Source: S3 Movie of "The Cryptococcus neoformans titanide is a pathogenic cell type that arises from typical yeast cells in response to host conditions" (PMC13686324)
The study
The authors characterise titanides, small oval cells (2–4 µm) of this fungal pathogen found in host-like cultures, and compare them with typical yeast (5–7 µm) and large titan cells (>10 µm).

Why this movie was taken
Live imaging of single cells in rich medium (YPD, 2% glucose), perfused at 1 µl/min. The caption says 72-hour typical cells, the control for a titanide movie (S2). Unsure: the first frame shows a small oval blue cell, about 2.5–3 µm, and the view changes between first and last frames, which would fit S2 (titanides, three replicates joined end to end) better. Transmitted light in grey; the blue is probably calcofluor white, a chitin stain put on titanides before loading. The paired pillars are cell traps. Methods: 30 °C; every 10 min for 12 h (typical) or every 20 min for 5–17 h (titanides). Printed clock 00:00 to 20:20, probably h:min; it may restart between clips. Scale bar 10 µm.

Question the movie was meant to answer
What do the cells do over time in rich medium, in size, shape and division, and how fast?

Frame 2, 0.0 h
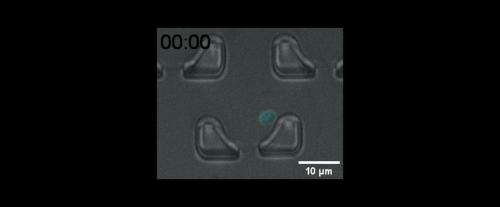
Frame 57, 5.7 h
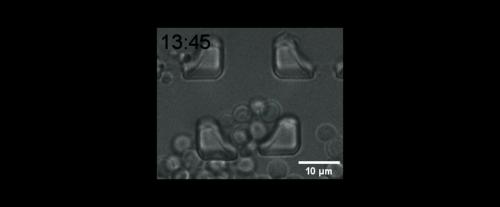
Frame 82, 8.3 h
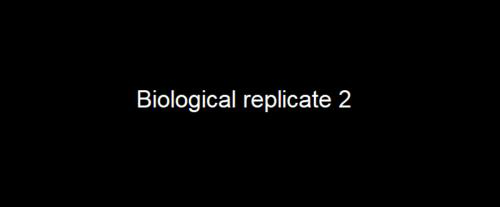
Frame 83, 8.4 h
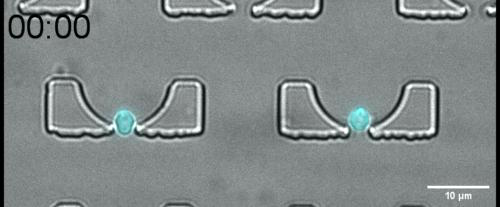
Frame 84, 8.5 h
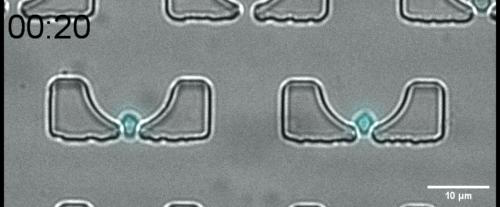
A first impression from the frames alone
Lag before the first bud clusters by replicate more than by starting size. Seen: the two replicate 2 founders first bud in the same frame (05:00). The two replicate 3 founders bud at about 05:40 and 06:20, and the single replicate 1 founder at 06:30. Replicate 3 founders start clearly smaller (about 2.5-3 x 3.3-3.5 µm) than those of replicates 1 and 2, yet end near the same 4.5-5 µm. From these rough sizes, replicate 3 cells gain several-fold in volume before budding while replicate 2 cells gain about two- to three-fold, in a lag only 40-80 min longer. Inference: smaller titanides may grow faster up to a common budding size, or the lag may be a wake-up timer set by culture history. A pure size threshold with one fixed growth rate fits poorly.

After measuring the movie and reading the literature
Too few cells to tie budding delay to culture
Five tiny fungal cells swell for roughly 4 to 6.5 hours before their first bud, as the paper reports; the timing looks grouped by culture, but five cells with hidden buds and shifting focus cannot show that culture matters more than starting size.

The needed test cannot be passed here. The claim that first-bud lag follows replicate more than starting size rests on five founders grouped 2, 2 and 1, for which the smallest attainable p is 0.067; I get 0.13 with the reader's times and 0.27 with mine. S2 is the same file, so there is no independent repeat.

What is seen: titanides are small, non-dividing oval cells, and all five founders swell and then bud. Buds are first clear at 06:30 in replicate 1, 05:00 in both replicate 2 founders, and 05:20-05:40 and 06:20 in replicate 3. Both replicate 2 founders precede both replicate 3 founders, and among these four replicate accounts for more lag variance (0.71-0.82) than start volume (0.32-0.44). That favours the reader. Against it, the two replicate 3 cells differ by 40-60 min, at least as much as the 20-40 min separating replicate 2 from the earlier replicate 3 cell. Replicate 2 founders are also larger by bright field, so size and replicate are confounded.

Two measurement limits matter. Replicate 2 buds must pass a 1.7 µm throat, so emergence before 05:00 is likely, but that is an inference: the faint 04:40 outline I saw was not confirmed by profile. Replicate 3 shifts focus. Its right founder looks tiny at 00:00 and one frame later has a stain outline as large as the replicate 2 founders'. Bright-field volumes are about 21, 22, 11.5 and 16 fL. In replicate 3 the larger cell buds later. Widths converge to 3.8-4.1 µm by 03:20. Only one of four cells swells clearly faster, partly through a 20-min jump coinciding with a halving of stain in both founders; drift and debris give no proof of a time gap. Replicate 3 size at budding cannot be measured.

The paper already reports the lag, swelling from 2.57 to 4.67 µm, synchronous first buds and a possible size threshold. Fig 7 was not available to open; S6 and S9 Figs do not show bud timing. In baker's yeast, quiescence exit depends on volume plus a culture-age timer (PMC5798409). What would be new is only whether titanides obey the same rule.

Cause (size threshold, faster growth of small cells, or culture timer) is untested. I conclude: a real, already reported lag in five of five cells, with a suggestive but unestablished grouping by replicate.

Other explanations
These may act together, so the figures are not exclusive.
1. Size-dependent lag. For: larger R2 founders bud first; rho -0.60 to -0.74 (n=4). Against: not significant; vanishes with stain outlines (rho about -0.1, n=5); R3R starts larger than R3L but buds later. About 0.35 as a contributor.
2. Culture-history timer. For: R2 before R3, R1 last; larger variance share. Against: n 2, 2, 1; culture confounded with start size, chip, focus and unknown time between loading and the first frame. About 0.3 as a contributor.
3. Smaller titanides swell faster. For: R3L 0.0086 against 0.0047-0.0058 µm/min. Against: 1 of 4 cells, with a suspect single-frame jump; R3R is small by bright field but not faster. About 0.15.
4. Interrupted acquisition or clock error in R3 near f142-143. For: joint stain and width step. Against: persistent debris, smooth drift, no duplicated frames; focus and cell rotation also change. About 0.15.
5. Founder swapped. Against: both stains fall by a similar fraction at once. About 0.05.

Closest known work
PMC5798409 (nearest outside the source; opened). S. cerevisiae leaving quiescence: larger cells bud sooner, near a critical volume of about 58 fL; older cultures are slower independently of volume, a 'timer' effect. Same: both halves of the reader's alternative. Differs: other species, over 1,200 cells. Left as new: only whether titanides do the same, which this movie cannot test.
PMC13686324 (source; opened). Same: lag, swelling to a common diameter, synchronous first bud, size threshold proposed. Differs: no replicate or start-size comparison found.
PMC8406298 (opened). Cryptococcus spores grow from small ovals to large round yeast synchronously. Differs: spores, not titanides.
PMC13274837 (opened). Ovoid small cells; no first-bud lag in the passages read.

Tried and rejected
- S2 as an independent repeat: identical file.
- Hidden R2L bud at 04:40: seen by eye, not supported by line profiles.
- Bud-size difference at 05:00 by profile: halo too wide to separate the two buds clearly.
- Stain-threshold volumes over the whole lag: threshold-dependent (13 to 26 fL between thresholds 0.7 and 0.5 in some frames), fail late in R3.
- Bright-field edge fit: in-focus frames only, with single-frame misfits.
- Duplicated frames or drift as proof of a time gap: none; the template match is unreliable in defocused frames.
- S1 as a lag control: other medium and cells.
- S9 Fig growth curves as a lag comparison: bulk OD of pre-swollen cells.

